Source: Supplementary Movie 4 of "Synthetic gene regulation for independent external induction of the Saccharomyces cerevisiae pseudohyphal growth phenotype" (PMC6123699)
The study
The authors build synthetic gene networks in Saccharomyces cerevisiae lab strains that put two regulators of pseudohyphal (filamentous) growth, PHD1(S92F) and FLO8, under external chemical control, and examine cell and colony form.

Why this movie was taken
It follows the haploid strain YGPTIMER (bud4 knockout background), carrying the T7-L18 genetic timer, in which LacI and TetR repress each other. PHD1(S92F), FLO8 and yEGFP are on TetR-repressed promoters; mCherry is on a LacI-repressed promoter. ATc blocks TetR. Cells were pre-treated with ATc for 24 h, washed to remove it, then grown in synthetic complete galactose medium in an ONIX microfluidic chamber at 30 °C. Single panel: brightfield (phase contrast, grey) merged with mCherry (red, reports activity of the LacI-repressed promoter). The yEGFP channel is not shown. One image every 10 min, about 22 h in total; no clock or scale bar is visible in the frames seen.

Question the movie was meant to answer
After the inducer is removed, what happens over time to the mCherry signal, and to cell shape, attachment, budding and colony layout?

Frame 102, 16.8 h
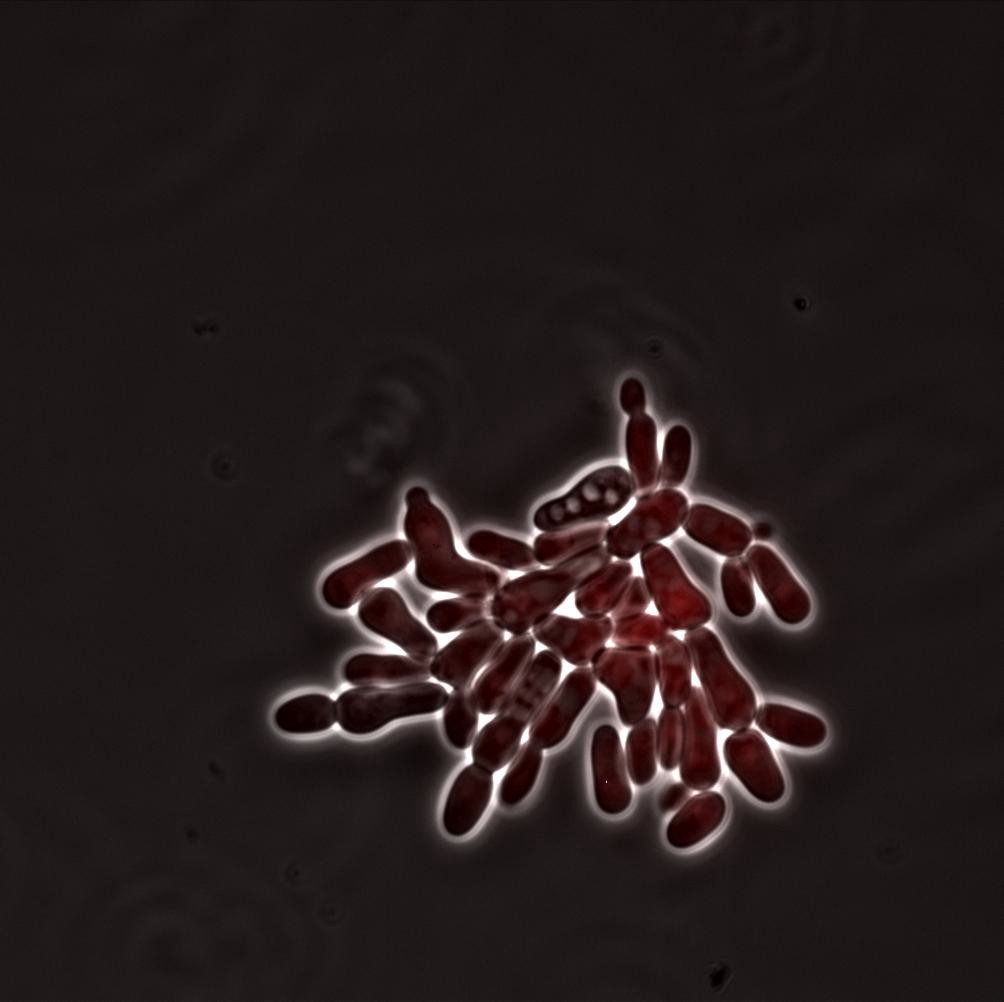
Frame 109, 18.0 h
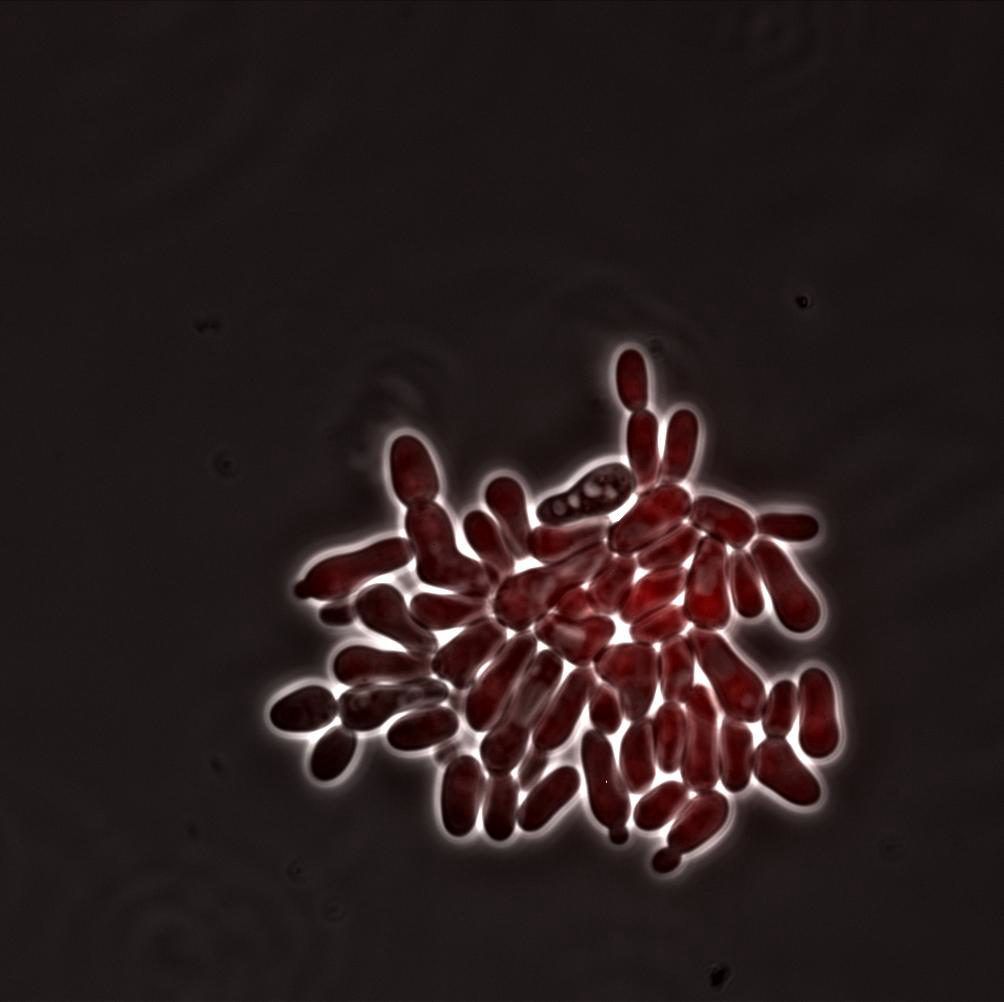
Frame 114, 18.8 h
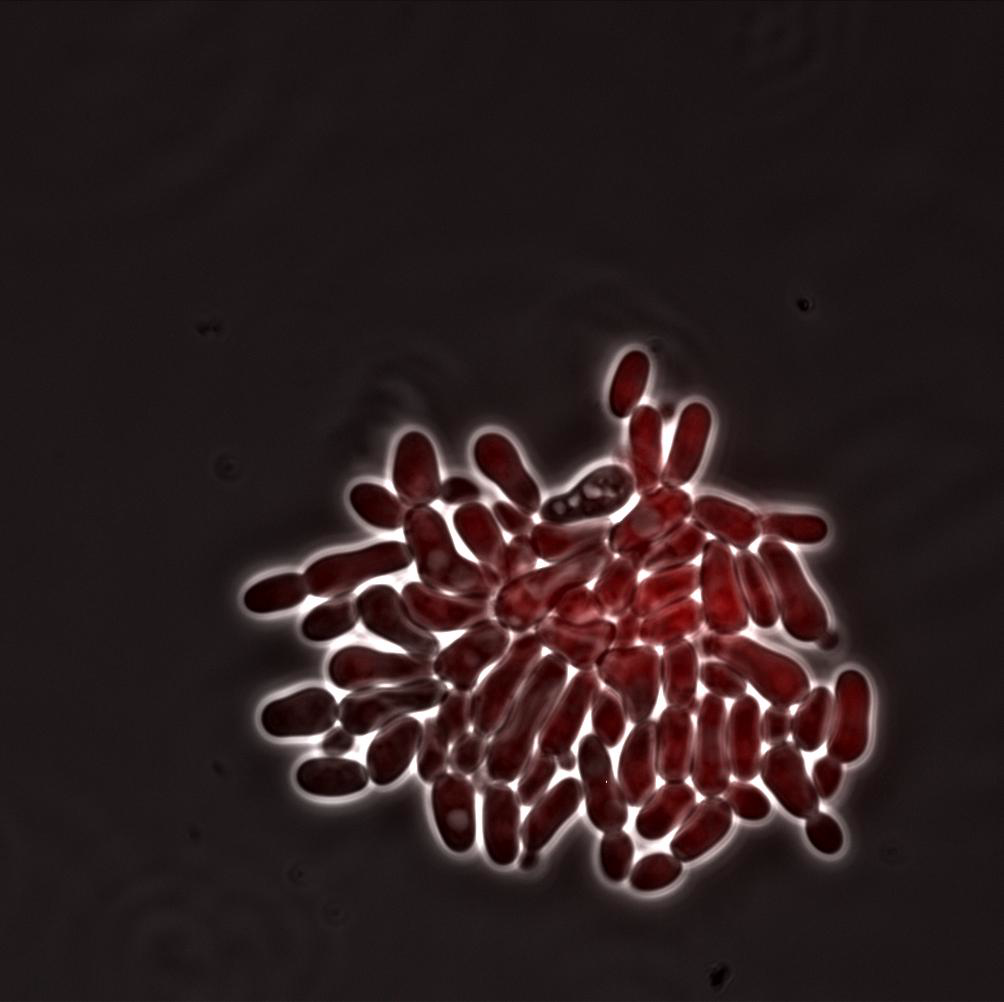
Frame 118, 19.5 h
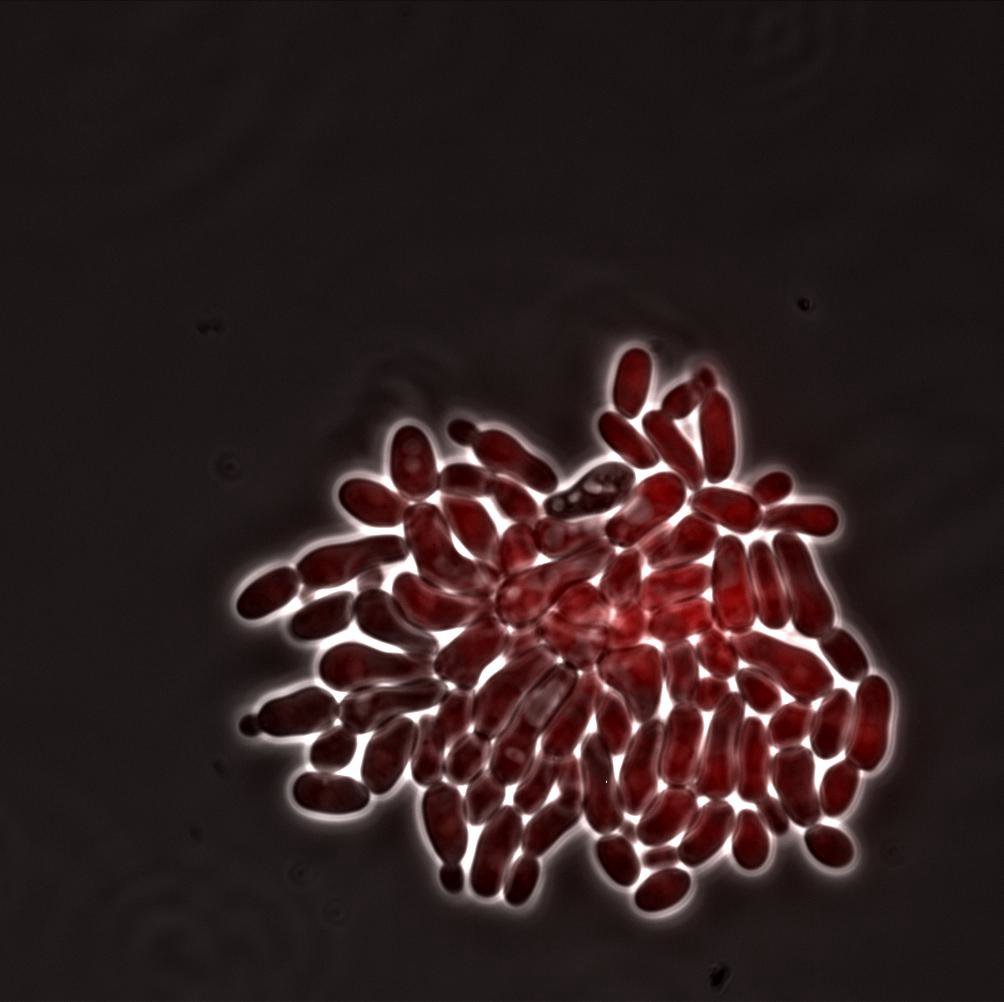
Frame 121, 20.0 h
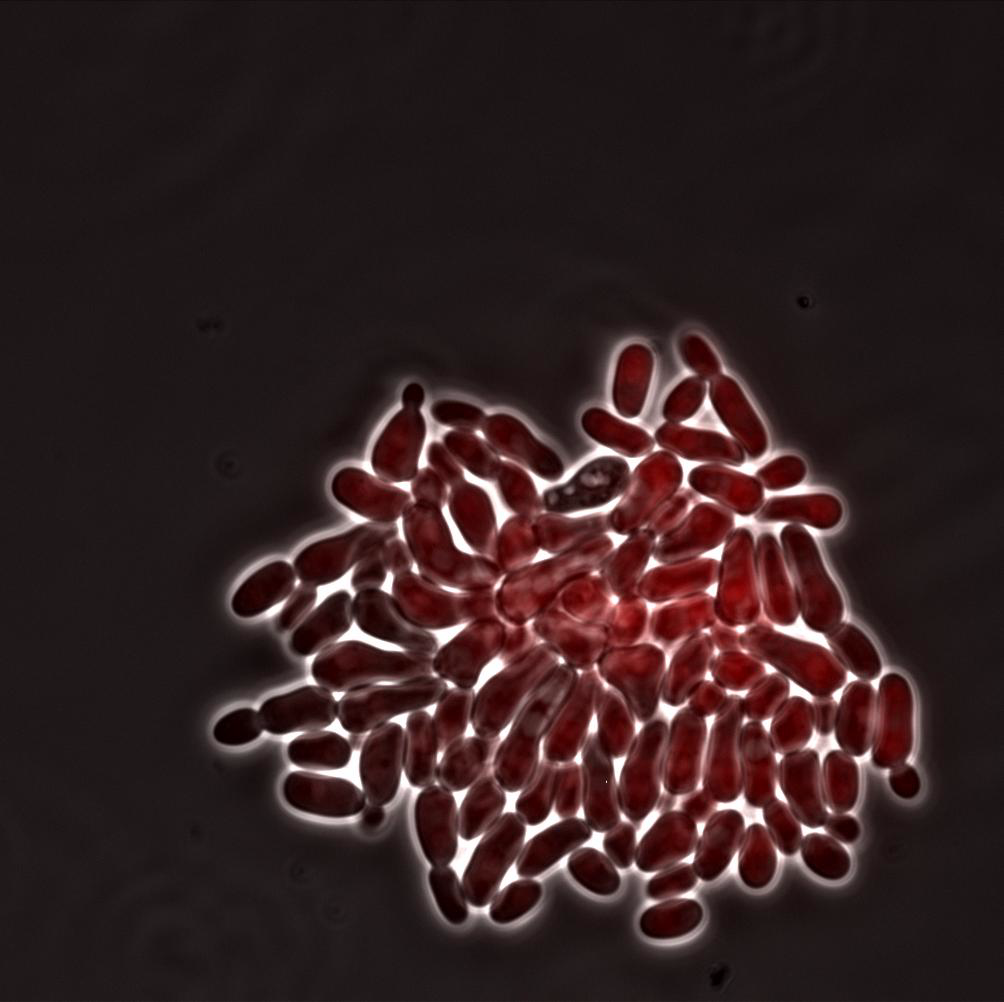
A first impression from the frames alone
A dim sector persists beside brightly switched cells although its cells keep budding. Seen: cells on the lower rod's far flank stay clearly dimmer in mCherry from about 17 h to the end, while budding and enlarging the flank. Other parts of the colony, including other outer cells, are bright. The dim area is a contiguous sector rather than scattered cells. The companion recording used in the notes reports yEGFP equally low there. Established: mutual repression can create heritable states, and siblings stay near each other in an attached colony. Inference: part of one lineage may occupy a long-lived state with both reporters low, or may inherit enough LacI to hold mCherry down. A perfusion, residual ATc or oxygen gradient could also produce a one-sided pattern, because position and ancestry are confounded.

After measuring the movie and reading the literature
One colony edge turns red late
In one yeast colony carrying a genetic timer, cells on the left edge stayed about half as red as the rest for hours while dividing normally, then also brightened, so they look late or slow rather than stuck, and a single colony cannot show whether ancestry or position is the cause.

No replicate exists and neither repressor was imaged, so this report describes one colony and cannot assign a cause.

The colony starts with its timer in the filamentous, green state and drifts back to red. The dim flank reported on the left is real. Cells descended from cell 6 (the paper's numbering) fall below the median of other dividing cells in 7 of 7 cases at frame 116 and 30 of 31 at 22 h, though 10 of 128 other cells are equally dim by then. Among outermost, thin-layer cells the left flank measures 26-27 at 22 h against 57-73 on the right and top, with intermediate values between. Early background shows no left-right fall-off. These cells are not sick: the darkest subtree, from cell 8, grew 6.9-fold in area.

Is it a lasting state with both reporters low? Probably not. The cell-8 subtree is the lowest of 12 in 40 of 40 frames, but it rises: nearly flat to about 18 h, then 4.3 units/h before a colony-wide jump that even a non-growing cell shows. It reaches a given early level about 4 h after the cell-9 subtree. GFP is not lowest there; 71 of 128 other cells have less at 22 h. The paper's 72 h cells, of a related strain in liquid, are uniformly red. However, full catch-up is not shown. After correction for the jump the late slope is only 2.0 units/h, and the ratio to other subtrees moves only from 0.44 to 0.60. A simply slower branch remains possible.

Ancestry or position? Cell 6 was the lowest of 6 cells at 8 h, and cells 8 and 13 the lowest at 13 h, when the cluster was small. Among edge cells clade gives the higher R2 up to frame 109, without a clear BIC advantage. From frame 116 a plain left-right, up-down gradient wins in 4 of 4 frames. Outer cells of neighbouring branches are dim too. Ancestry and position are thus confounded, as the first reader said. Inherited LacI is plausible but untested; flow direction is unknown.

The source paper reports the colony-wide reset and shows this colony in Fig. 6b, where the unevenness is visible, but does not discuss it. Variable delays in yeast lineages are known for GAL induction. What remains new is one described example of a late or slow flank in a timer colony. Several colonies with known flow, and repressor imaging, would decide it.

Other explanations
1. Position effect (flow, residual ATc, nutrient, oxygen), about 0.4 as a main or contributing cause; overlaps with late reset. For: smooth two-sided gradient; plane beats clade in 4 of 4 late frames; plane plus radius beats clade for all cells; outer parts of the cell-14, 13 and 11 branches are also low (43, 40-47, 43); subtree 14 falls from 34 to 26-27 at most as it grows outward (31 at frame 109, 26 at 119). Against: difference already present at 8-13 h in a small cluster; top and right edges are bright. Flow direction unknown.

2. Lasting lower rate or amplitude in this branch, about 0.25. For: ratio stays 0.44-0.60 throughout; late slope is low. Against: flat phase followed by a rise.

3. Heritable both-reporters-low locked state (the first reader's boldest idea), about 0.07. For: lowest in 40 of 40 frames while dividing. Against: mCherry rises about 3.5-fold, or about 2-fold before the jump; GFP not the lowest; 72 h liquid culture of a related strain uniformly red (Fig. 6d).

4. Dilution by fast growth alone, about 0.1. Against: the cell-9 subtree grows faster (0.35/h) yet is twice as bright.

5. Illumination, focus, stacking or glow alone, under 0.1. Early background has no left-right fall-off, though there is a weak vertical slope and coarse quantisation; single-layer edge cells show the difference; glow outside the left edge is 0.2 at frame 116.

6. Plasmid or copy-number difference or mutation, about 0.05; untested.

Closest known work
PMC6123699 (source, opened): same colony, colony-wide green-to-red reset; no lineage or flank analysis.
PMC5293160 (opened, passages): nearest other paper opened. Yeast GAL induction with long, variable delays depending on history, and competition between lineages. Same: variable delay of switching in tracked yeast lineages. Different: natural network, and late cells do not grow, whereas here they do.
PMC2652393 (opened, passages): bistable lac switch in E. coli with heritable stochastic switching. Different organism and circuit, no colony pattern.
PMC7608687 and PMC7290156 (not opened, search abstracts): toggle-switch patterns in imposed gradients, relevant to the position rival.
The original timer paper (source reference 12) was not found and not compared.
Left as new: only the description of a late or slow flank in this one timer colony.

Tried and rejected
Full automatic segmentation was too fragmented in the vacuolated and stacked centre; propagated clade maps and a simpler body mask were used. Neighbour pairs across left clade borders were not consistently more unlike than pairs within a clade. Aspect ratio did not differ (1.74 against 1.31-1.89 at frame 133), so delayed rounding is not claimed. The 22 h readings at paper-numbered cells were dropped because markers fell on borders; taken at face value they put cells 8 and 6 at 58-59 and cells 14 and 13 at 35-41, which speaks against cell 8 being darkest itself. My first claim, that the flank then rose at a rate similar to the others (7.4 units/h), was narrowed after correction for the colony-wide jump.

